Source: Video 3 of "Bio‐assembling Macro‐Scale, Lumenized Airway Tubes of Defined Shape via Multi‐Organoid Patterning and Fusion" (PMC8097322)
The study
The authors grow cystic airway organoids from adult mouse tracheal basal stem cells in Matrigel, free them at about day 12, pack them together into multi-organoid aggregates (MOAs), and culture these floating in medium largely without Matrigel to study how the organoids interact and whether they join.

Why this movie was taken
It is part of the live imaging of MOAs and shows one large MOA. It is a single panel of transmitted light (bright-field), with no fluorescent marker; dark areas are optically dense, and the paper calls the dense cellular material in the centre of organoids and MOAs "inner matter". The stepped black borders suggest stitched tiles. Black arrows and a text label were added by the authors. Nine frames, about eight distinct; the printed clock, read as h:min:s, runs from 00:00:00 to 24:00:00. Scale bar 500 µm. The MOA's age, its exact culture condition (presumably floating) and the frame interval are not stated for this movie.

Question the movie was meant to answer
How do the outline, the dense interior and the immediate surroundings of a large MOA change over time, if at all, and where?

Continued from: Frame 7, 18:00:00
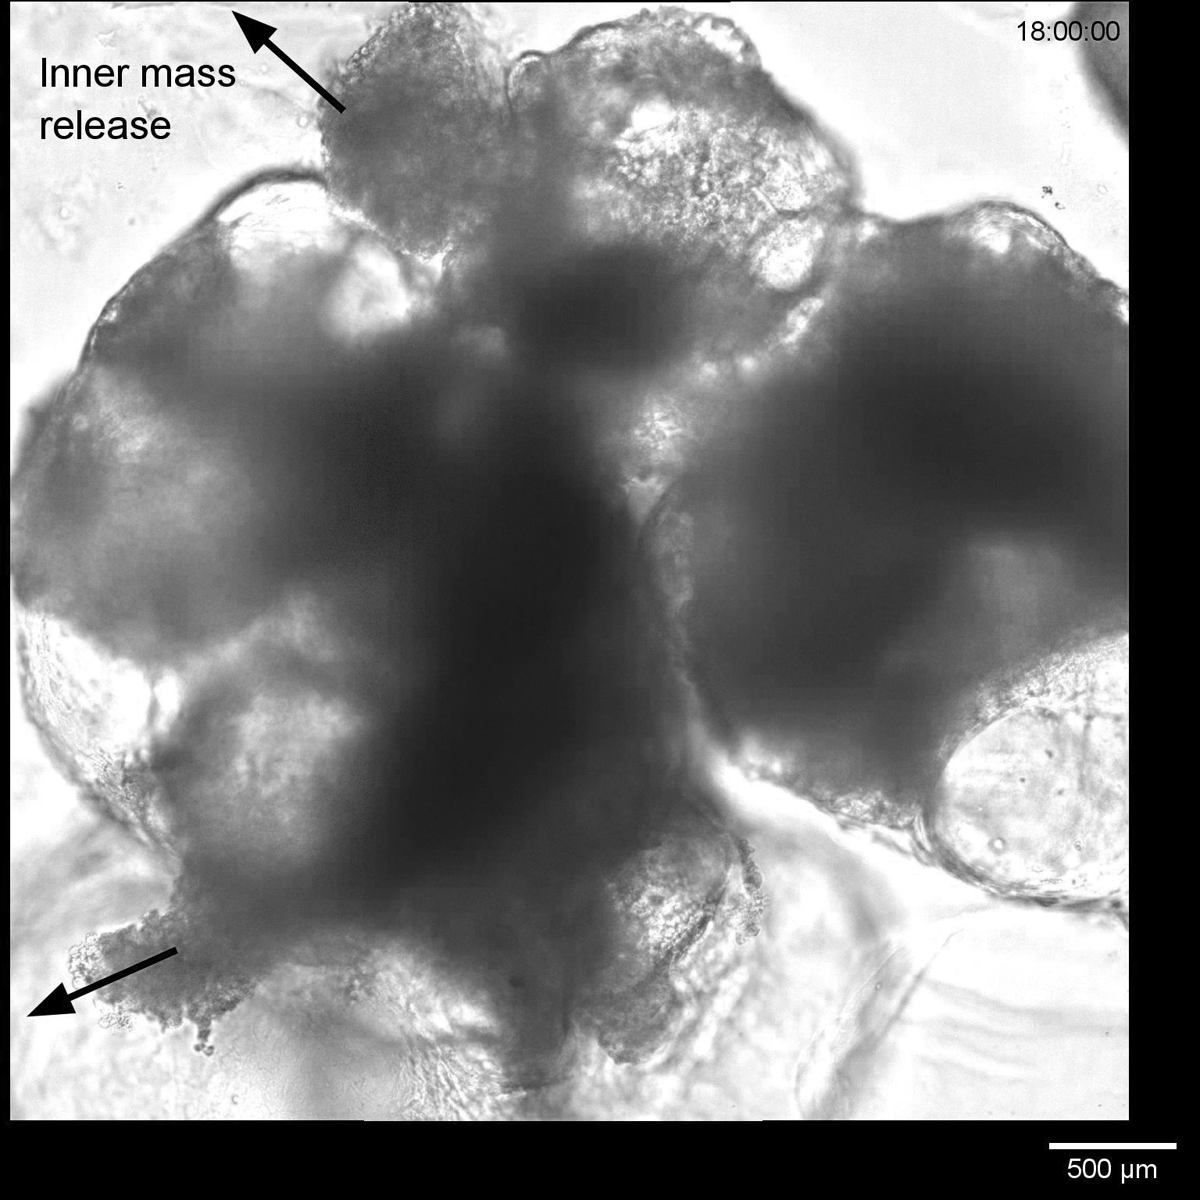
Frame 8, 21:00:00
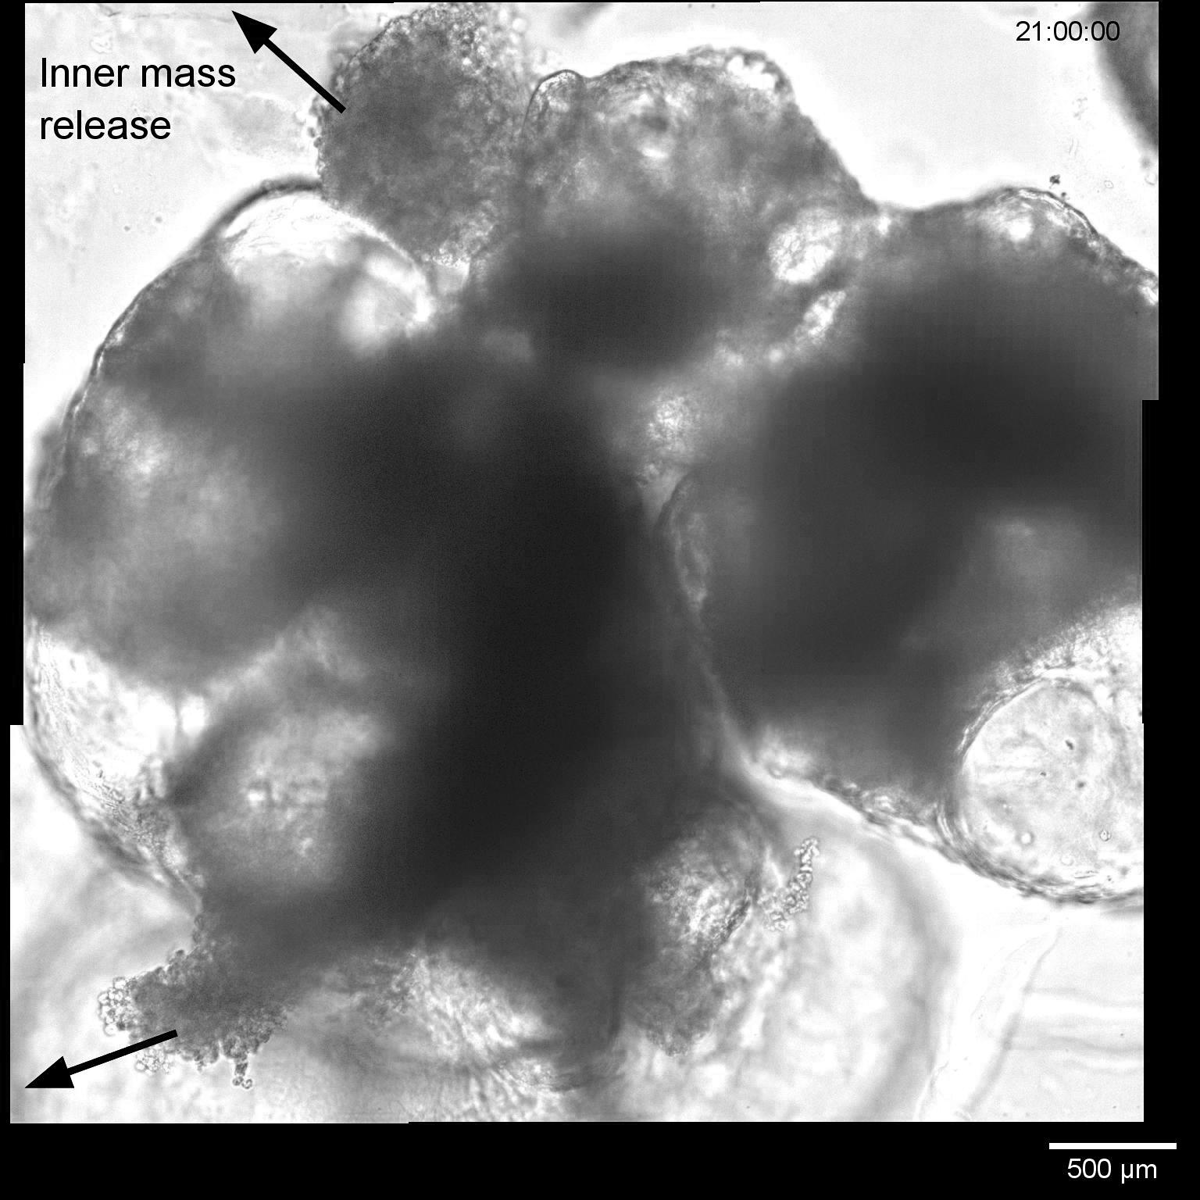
The upper cyst is still deflating, and it now flattens as well. Its top has sunk roughly 100 µm relative to the left lobe while its base keeps its width, and the translucent granular patch left at 18 hours has turned dense. The wall is probably settling onto tissue and inner matter as fluid is lost; contraction or rolling could contribute.

The right lobe's cyst does the opposite: its lumen grows from about 0.76 to 0.86 mm tall, its outline rounds and its internal strand disappears. Fluid secretion could be inflating it and smoothing out its folds, but this part of the aggregate also shifts, so a turning cyst could show a wider section. Either way, the two cysts are not losing fluid together.

The released mass has not clearly grown, so its earlier expansion seems to have slowed. It is better separated from the cyst by a deeper notch, and more rounded grains show along its edge, as expected if loosely held cells or debris are coming apart.

The lower-left tongue moves with the turning lower tissue without lengthening, though its fringe of grains is clearer. The beaded strip by the lower lobe now stands off from the wall, suggesting detached material rather than epithelium. The cleft between the main lobes narrows by a further 50 µm, but a boundary remains.

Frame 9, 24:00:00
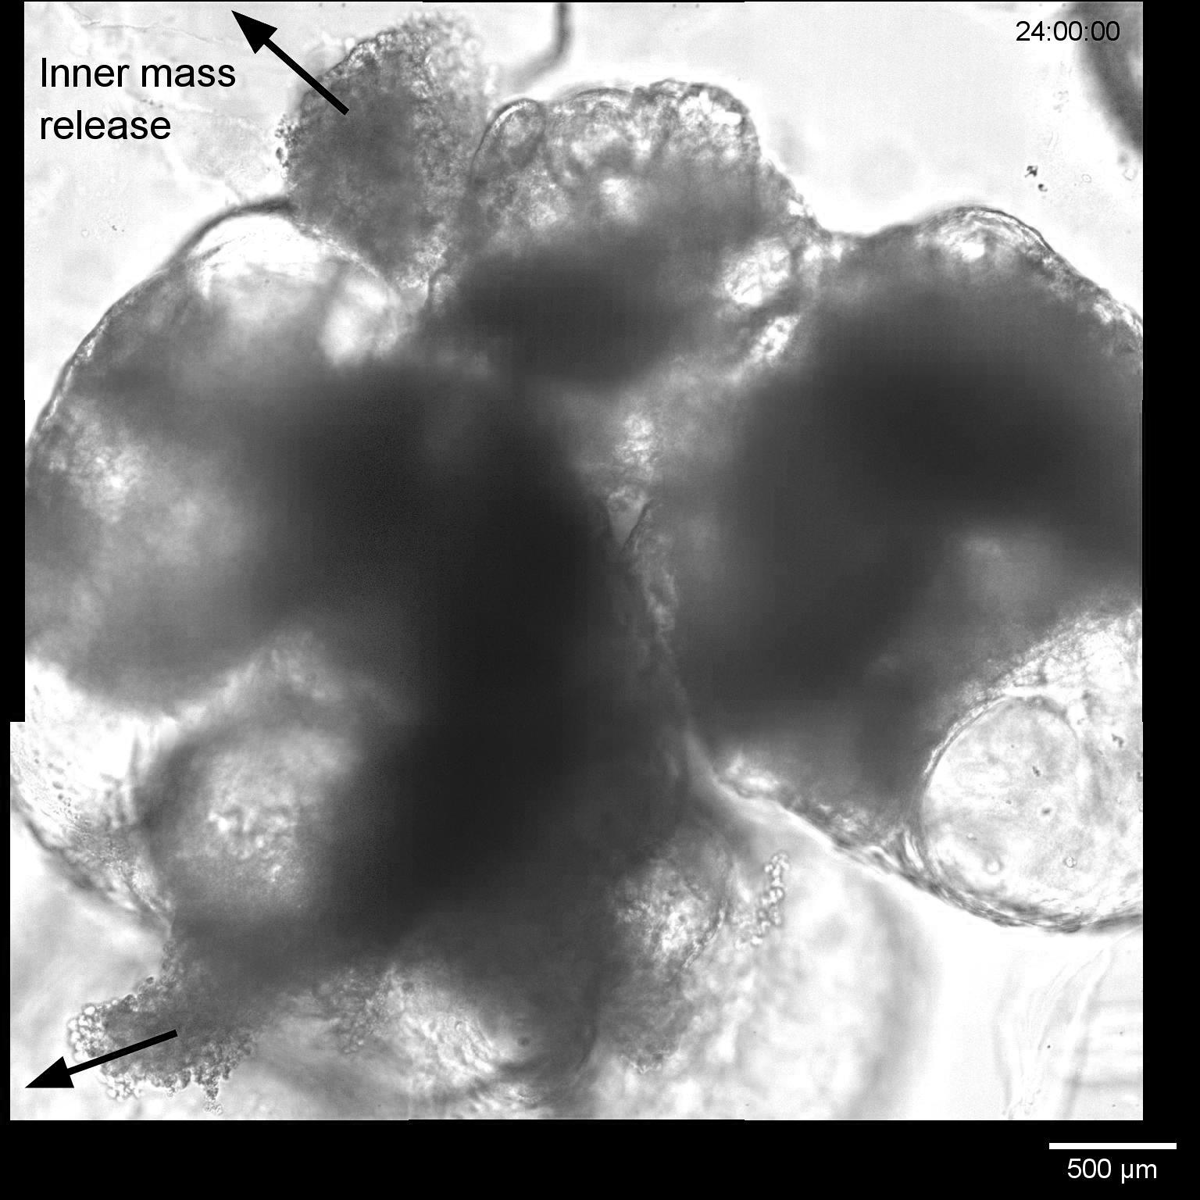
Release and collapse have both slowed by the end of the day, leaving a reshaped but still lobed aggregate. The released mass drifts with the tissue without spreading, and its notch against the upper cyst looks deeper, so its granular material coheres as a clump beside the epithelium.

The upper cyst settles only about 50 µm more relative to its neighbours, and its wall is now scalloped, as expected of slack epithelium folding after fluid loss. Its upper part has become more translucent again, so the opacity at 21 hours may have been partly an effect of tissue orientation rather than lasting filling. The right cyst, by contrast, is now a smooth, nearly round lumen about 0.9 mm tall, against 0.55 mm at the start.

The lower-left tongue and beaded strip keep their loose grains without clear growth. The cleft is narrower than at any earlier time, and the gap in the bridge is reduced to a dim, sharp-edged slit, yet both persist, so closer packing has not become complete fusion. Over 24 hours, the upper lobe lost most of its dense column as material accumulated outside it, and the lower part of the left lobe became paler. The cores of the two largest lobes stayed just as opaque, and no wall opening was resolved.

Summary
Airway cysts packed into this aggregate enclose fluid and dense inner matter within epithelial walls. Each lumen's shape probably depends on ion-driven fluid transport, wall tension and leakage. From 0 to 9 h the dense cores stayed stable, but the two main lobes had already begun to swing together, loose grains appeared on the lower lobe (from 3 h), and by 9 h a dense bulge showed beneath the clump outside the upper lobe. By 12 h the upper cyst's free wall had moved inward as the bulge pushed out. By 15 h the bulge had become a broad protrusion while the upper lobe lost about a third of its opaque area; by 18 h its dense column had gone pale and the cyst had lost nearly all its clear lumen. From 18 to 24 h the cyst flattened and its wall scalloped, while the mass stopped growing and separated at a notch. Meanwhile the right cyst grew from about 0.55 to 0.9 mm tall, the clear space under the left dome deepened, and a pale area spread through the lower left lobe. The cleft narrowed throughout, from about 600 to 275 µm between its facing corners, without visibly fusing. Expulsion of contents with deflation of the neighbouring cyst is the likeliest reading, but turning of the aggregate contributes and no wall opening was resolved.

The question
The movie answers partly. The outline changes mainly at the upper lobe: a granular mass protrudes and the neighbouring cyst collapses, shown best by comparing 9, 15, 18 and 24 h. The main lobes also pack closer, at a fairly steady pace across the day. The dense interior changes locally: the upper lobe's opaque area roughly halves, mostly between 12 and 18 h as the mass outside it grows, and the left lobe becomes paler above the lower-left tongue, whereas the cores of the two largest lobes keep their opacity. Bright-field cannot separate emptying from thinning or tilting. In the surroundings, granular material accumulates beside the upper lobe, and loose grains line the lower-left tongue and the lower lobe. These support the authors' "inner mass release", most strongly at the upper site, where loss inside accompanies growth outside. The tongue gained grains but did not lengthen once its tip was in view, so its release is less certain. In the authors' companion movie of a small aggregate, a cyst also shrinks while grains gather outside an apparently closed wall.

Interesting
1. The upper cyst collapses as the adjacent mass grows (12–18 h), while the right lobe's cyst enlarges. The cysts probably have separate lumens: one may leak or be squeezed while the other keeps secreting; airway organoids elsewhere swell through CFTR-driven fluid transport (PMC7349680). I am confident in the timing and unsure of the cause. Fluorescent dextran injected into one lumen, imaged in faster z-stacks with and without blebbistatin or a CFTR inhibitor, would test this.

2. The released mass stays a coherent clump through 24 h. Mucus or surviving cell adhesion could hold it together. In other cultures, removing matrix can turn organoids apical side out, and matrix-free aggregates shed excess cells into the medium (PMC9089294), so loss of Matrigel may favour release here; that is a guess. Viability dyes and staining for mucins, E-cadherin, ZO-1 and KRT5 would show whether the clump is debris, mucus or living epithelium, and which side faces out.

3. The right cyst's internal strands, clear at 0 h, are gone by 21 h as its lumen rounds. Inflation may be flattening folds or breaking partitions between lumens; in other epithelial organoids luminal pressure drives lumen fusion (PMC12238380). My confidence is low, because rotation could hide the strands. Membrane-labelled organoids in two colours, imaged in three dimensions, would decide.

